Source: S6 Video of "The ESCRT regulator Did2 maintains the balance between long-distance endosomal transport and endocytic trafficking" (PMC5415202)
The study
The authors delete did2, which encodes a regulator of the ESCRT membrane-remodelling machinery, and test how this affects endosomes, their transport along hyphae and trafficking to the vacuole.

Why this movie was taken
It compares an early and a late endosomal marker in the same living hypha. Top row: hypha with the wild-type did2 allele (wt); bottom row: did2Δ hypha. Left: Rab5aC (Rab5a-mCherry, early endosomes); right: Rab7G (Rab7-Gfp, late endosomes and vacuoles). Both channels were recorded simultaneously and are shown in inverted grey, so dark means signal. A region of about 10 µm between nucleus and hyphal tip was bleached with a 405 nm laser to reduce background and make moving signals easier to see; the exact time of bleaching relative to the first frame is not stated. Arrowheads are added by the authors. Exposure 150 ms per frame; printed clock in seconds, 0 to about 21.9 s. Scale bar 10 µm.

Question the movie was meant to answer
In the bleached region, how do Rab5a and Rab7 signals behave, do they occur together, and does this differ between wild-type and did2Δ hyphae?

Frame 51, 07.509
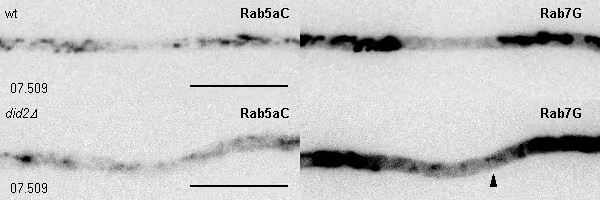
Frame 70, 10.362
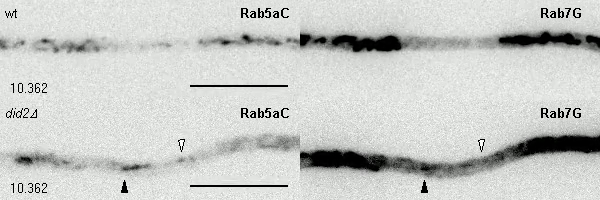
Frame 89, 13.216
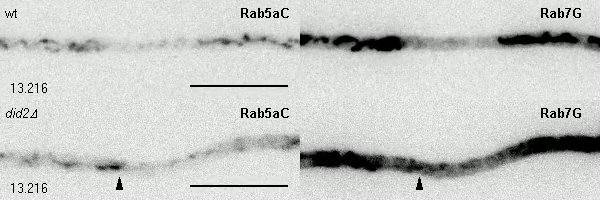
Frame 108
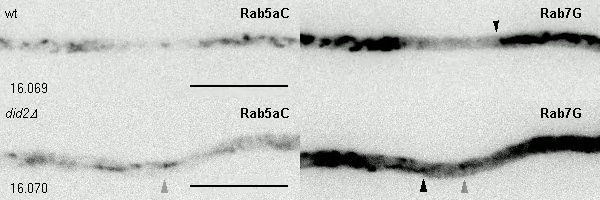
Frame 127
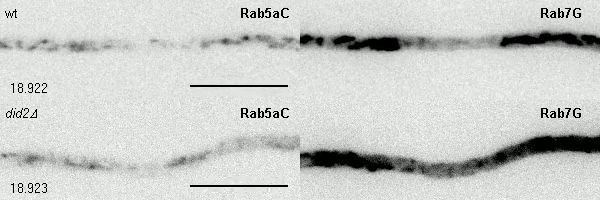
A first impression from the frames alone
Dual-labelled endosomes travel in both directions. In the frames, Rab5a and Rab7 move together from the right flank toward the trough (about 7.5-10.4 s) and another pair moves toward the bend (about 14.7-16.7 s), both near 2 µm/s. Established knowledge: kinesin-3 and dynein drive opposite runs of early endosomes in this fungus. Inference: acquiring Rab7 without Did2 does not by itself lock an endosome into one direction, although it may change run length or the frequency of reversal. Opposite runs also argue against bulk cytoplasmic flow as the cause of shared movement. The two runs are probably different endosomes, so reversal by one endosome is not shown.

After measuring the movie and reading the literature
Endosomes carrying both Rab5 and Rab7 run bidirectionally
In one fungal thread lacking Did2, one compartment carrying both an early and a late endosome label ran one way and one ran the other way, at about 2 µm/s; the source paper already plots such opposite runs.

What could not be tested comes first. No motor is labelled, the tip side is not marked in this movie, no other movie carries both labels, and two runs cannot show whether Rab7 or Did2 alters direction, run length or turning.

Early endosomes of Ustilago maydis travel both ways along hyphae on kinesin-3 and dynein (established; review PMC4148197). The finding says that endosomes also carrying Rab7 do so in a did2Δ hypha. In the pixels of this one hypha, one Rab5/Rab7 signal runs 11 µm leftward at 2.5 µm/s and another about 5 µm rightward at 2.2 µm/s. When both labels must lie on the line at once, each run clears every time-shifted line: 38.8 against 21.7, and 39.9 against 21.5. A third run marked by the authors is marginal, 27.7 against 27.4. Some measurements are weaker: Rab5 alone on the inbound line is matched by 3.4% of shifts, Rab5 trails Rab7 there by more than the usual channel offset, and the mirrored-slope check is spoiled by real opposite runs. Bleed-through is unlikely, since each label has bright structures weak or absent in the other. Rab5 runs of both signs overlap in time, so a single bulk flow is rejected.

The interpretation is partly supported: both directions occur. Motor assignment is inference. The remark that the runs are probably separate endosomes stays open. The inbound signal stops, creeps back about 1.6 µm, and the outbound run starts there; the authors' arrowheads split at that point. Rab5 then disappears from the site while Rab7 stays. That resembles a turn with division. Against it, Rab7 at the site does not fall, although it is near the display ceiling, and a Rab5 carrier arrives from the left, roughly in line with the outbound run, without Rab7 at the outbound strength: an injected spot of that strength would have been detected. Pick-up by this passing carrier is at least as likely.

The directional result is in the source paper: Fig 6D plots this hypha with paired arrowheads on opposite slopes, Fig 6A marks more, and Fig 7C draws Rab7-bearing endosomes moving both ways. Single-label movies of did2Δ show both directions, 5 and 5 for Prc1, but 1 right and 7 left for Rab5a.

The finding is real and ordinary. What remains new is one Rab7 spot left behind in one event, worth a look only if it recurs in unsaturated data.

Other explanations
All about how the two runs relate; one event, so percentages are judgement.
(a) One endosome stops, turns and divides, leaving Rab7. For: creep in both channels; Rab5 leaves, Rab7 stays. Against: Rab7 at the site shows no fall on departure (raw 254 before, 250 after; integrated 1333 to 1350, frames 97-109), though the raw signal is near the 255 ceiling, so the test is not decisive. Also against: a Rab5 carrier from the left reaches the site at frame 93 and is roughly collinear with the outbound line. About 35%.
(b) That passing carrier leaves with Rab7, by transfer or by coupling to a Rab7 particle drifting in from the right (frames 88-99). For: its Rab7 score is -1.4 before the site, while an injected spot of 40 grey levels on that path scores 16 and the outbound contrast is 38, so Rab7 at outbound strength would have been seen. About 40%.
(c) Unrelated endosomes overlapping at a crowded site. About 25%.
(d) Bulk flow: rejected. (e) Bleed-through: unlikely. (f) Chance overlap with Rab7 haze: unlikely for the 2 clear runs, open for the third.

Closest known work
Nearest: PMC5415202, the source (passages and figures opened): same hypha, same opposite slopes plotted. Left as new: only the Rab7 spot left at the meeting point, one event.
PMC4148197 (opened, passages): review; early endosomes in U. maydis and A. nidulans move both ways on kinesin-3 and dynein and turn; Rab5 is replaced by Rab7 on the way to the vacuole. No dual-label did2 tracks.
PMC2884189 (opened, passages): A. nidulans DidB/Did2 and Vps32 on bidirectional early endosomes; no Rab5/Rab7 dual imaging in the passages read.
PMC4205857 (opened, searched for Rab7 and late endosome, no match).
Abstract only: PMC11914609 (early ESCRT loss blocks Rab conversion), PMC10035078 (late endosomes move both ways in dendrites).

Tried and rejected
Automatic directional bias: too few dual lines, and slow creeping lines dominate. Mirror-slope null: contaminated by real opposite runs; replaced by a both-channel time-shift null. Rab7 budget at the split: no fall, but signal near 255. Label order on the carrier: Rab5 trails Rab7 by 5-7 px inbound against about 2 px at pause and outbound; the extra 3-5 px may be an elongated endosome or two particles, and weakens the claim that the inbound labels share one point. Third dual run: marginal. Literature searches on Rab7 motility gave no closer paper.

